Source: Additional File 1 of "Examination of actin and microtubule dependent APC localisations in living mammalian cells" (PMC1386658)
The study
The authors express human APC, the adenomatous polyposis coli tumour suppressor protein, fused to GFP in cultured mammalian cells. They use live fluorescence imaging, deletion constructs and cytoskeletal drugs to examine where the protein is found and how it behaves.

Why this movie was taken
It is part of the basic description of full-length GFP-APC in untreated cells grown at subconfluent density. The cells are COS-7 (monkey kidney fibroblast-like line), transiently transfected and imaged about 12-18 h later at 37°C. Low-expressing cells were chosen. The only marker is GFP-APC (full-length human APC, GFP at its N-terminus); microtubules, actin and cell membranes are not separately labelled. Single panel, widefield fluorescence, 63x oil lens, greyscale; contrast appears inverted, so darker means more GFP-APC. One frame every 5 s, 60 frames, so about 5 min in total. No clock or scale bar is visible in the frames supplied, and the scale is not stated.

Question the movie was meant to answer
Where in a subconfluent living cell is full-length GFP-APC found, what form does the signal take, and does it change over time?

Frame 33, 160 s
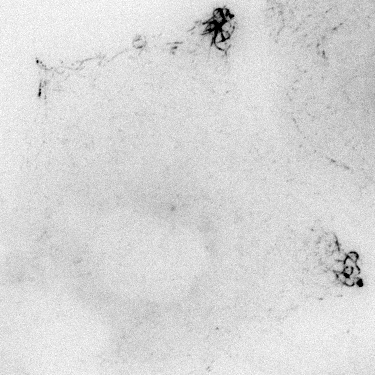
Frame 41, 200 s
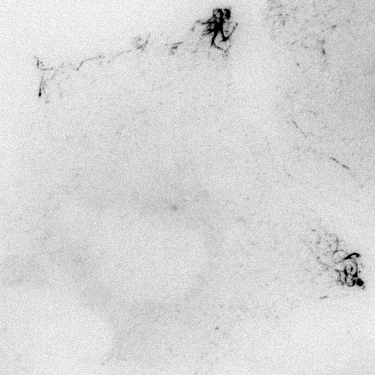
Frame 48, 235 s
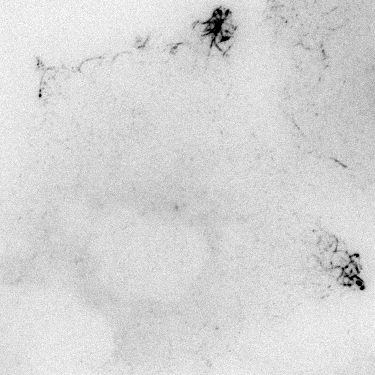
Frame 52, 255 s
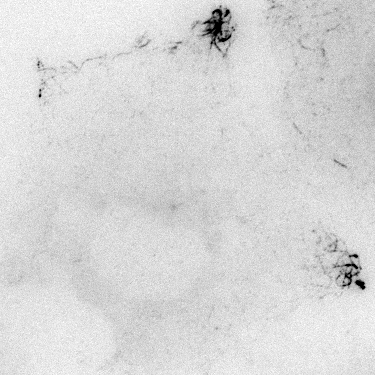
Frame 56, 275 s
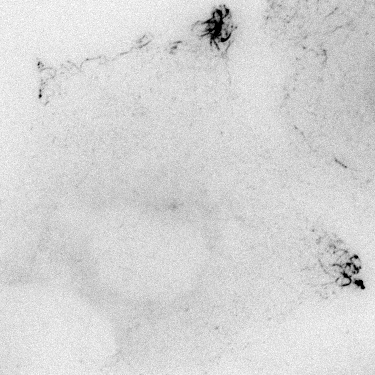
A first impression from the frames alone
A tapered APC filament loses its shaft and leaves a lasting knob at the edge. Seen: from about 190 to 210 s the arch becomes a thick, flattened strand, heaviest at its edge-side end and tapering inward. By 225 s the inward part is thin or gone, while a dense knob stays at the edge-side end and persists to 295 s. Known: APC enriches toward microtubule plus ends. Inference: the microtubule may have shortened through its APC coat and left the APC behind, held by cortex or membrane; if so, APC that arrives on microtubules can become a separate peripheral deposit. The alternatives are that the shaft slid or folded into the cluster, or that APC moved along it into the knob. This is the movie's best single event for asking how edge deposits form.

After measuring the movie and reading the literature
Edge APC knob was already there
In one event in one cell, an APC strand at the cell corner loses its inner part while a dense knob stays at the edge; because that edge spot was already dense in all 60 frames of the movie, the event does not show a shrinking microtubule making a new deposit, and without a microtubule label the cause cannot be settled.

What could not be tested comes first: this movie labels only APC, so whether the strand was a microtubule, which way it pointed and why it was lost are unknown. One measurement also went against my first reading: signal in a tight circle on the knob rose by about 24% between frames 39-40 and 46. This is one event in one cell.

The visible change is real. At 190-210 s a thick dark body with a faint inner tail lies inside the margin of the lower corner. The tail goes between 210 and 215 s, and the body then shortens from its inner end by about 1 um in 15 s (scale inferred from Fig. 4A). Drift, repeated frames and background do not explain it.

The proposed story, a microtubule leaving its APC behind as a new deposit, is not supported. First, the knob is old: the spot is dense in 60 of 60 frames, against a median of 19 of 60 for 140 comparison spots in the mesh. Second, the loss runs the other way from the authors' deposition movie. In the one event I measured there, a gap opens beside the punctum and the strand retreats inward. Here the part beside the knob survives longest, and a bar still joins the knob to a bead where other strands meet.

The best reading, at about 0.5, is a lasting edge spot met by restless curved strands that lay together and then separated. Three branches near the bead fit this, but the width test was weak and clipping blocks an intensity test. APC moving or compacting into the knob is possible: the tight signal rose, although the rise began before the loss, did not last and stayed within earlier values, and a wider box lost signal. A looped microtubule shortening towards the edge is also possible.

The exact event appears in 0 of 5 other movies opened; clear deposition appears in 1 of 5. By eye, edge knobs also outlast strands in Additional File 9 and, with the edge retracting, in Additional File 10 under nocodazole.

The nearest opened paper is the source itself. It does not describe this event, but it reports deposition of APC at the periphery by shrinking microtubules, partial deposition, and gathering of puncta on shrinking tips. Later work describes APC clusters at the edge and on shrinking ends. What is left as new is one ambiguous rearrangement, so interest is low.

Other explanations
(A) An outward-pointing microtubule shortens from its edge end and leaves APC behind: about 0.07. Against: in the one S2 event measured, a gap opens beside the punctum and the strand retreats inward, peaks at px 14, 25 and 34 in frames 14-16. Here the inner end goes first and the part beside the knob lasts longest, and the knob is old.
(B) A looped microtubule with its plus end pointing inward shortens towards the edge: about 0.15. For: direction of loss and fast tail loss. Against: the thick part recedes only about 4 um/min, against 21.6 um/min reported for retrograde puncta; polarity is unknown.
(C) APC moves or compacts along the shaft into the knob: about 0.15, raised. For: tight disc up about 24%, more clipped pixels. Against: the rise starts before the loss, is not lasting and is within the earlier range; the wider box falls.
(D) Local focus change or compression: about 0.05. Against: negligible drift, stable background, sharp neighbouring strands.
Remaining 0.08: none of these.

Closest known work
Nearest opened: PMC1386658, the source. Same protein, cells and deposition process; it differs in that its example shows the strand leaving the punctum, while here the knob is old, stays connected and the inner end is lost first. What remains new is one unexplained rearrangement, not a new process.
PMC11617872 (passages opened): APC-KIF2A clusters at the cell edge and APC on growing and shrinking ends in LLC-PK1 cells; the passages read do not describe a shaft lost beside a lasting knob.
PMC4895226 (abstract only): kinesins bring APC to the edge; not this event.
PMC2174811 (from memory, not in the open collection): not read, no claim rests on it.

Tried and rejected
My earlier statement that the knob gains no detectable signal is withdrawn: the tight disc rises about 24%, although the wider box falls. The width test for bundled strands was weak. Connected-component area alone flickers (frames 38, 45). The S2 line scan recovered the authors' deposition event, so the method can detect one. S9, all frames now seen (60 of 60): strands regroup constantly and edge knobs outlast them by eye, but no event was measured. S10: hooked strands vanish to a knob in nocodazole, but the edge also retracts, so it does not decide the mechanism.

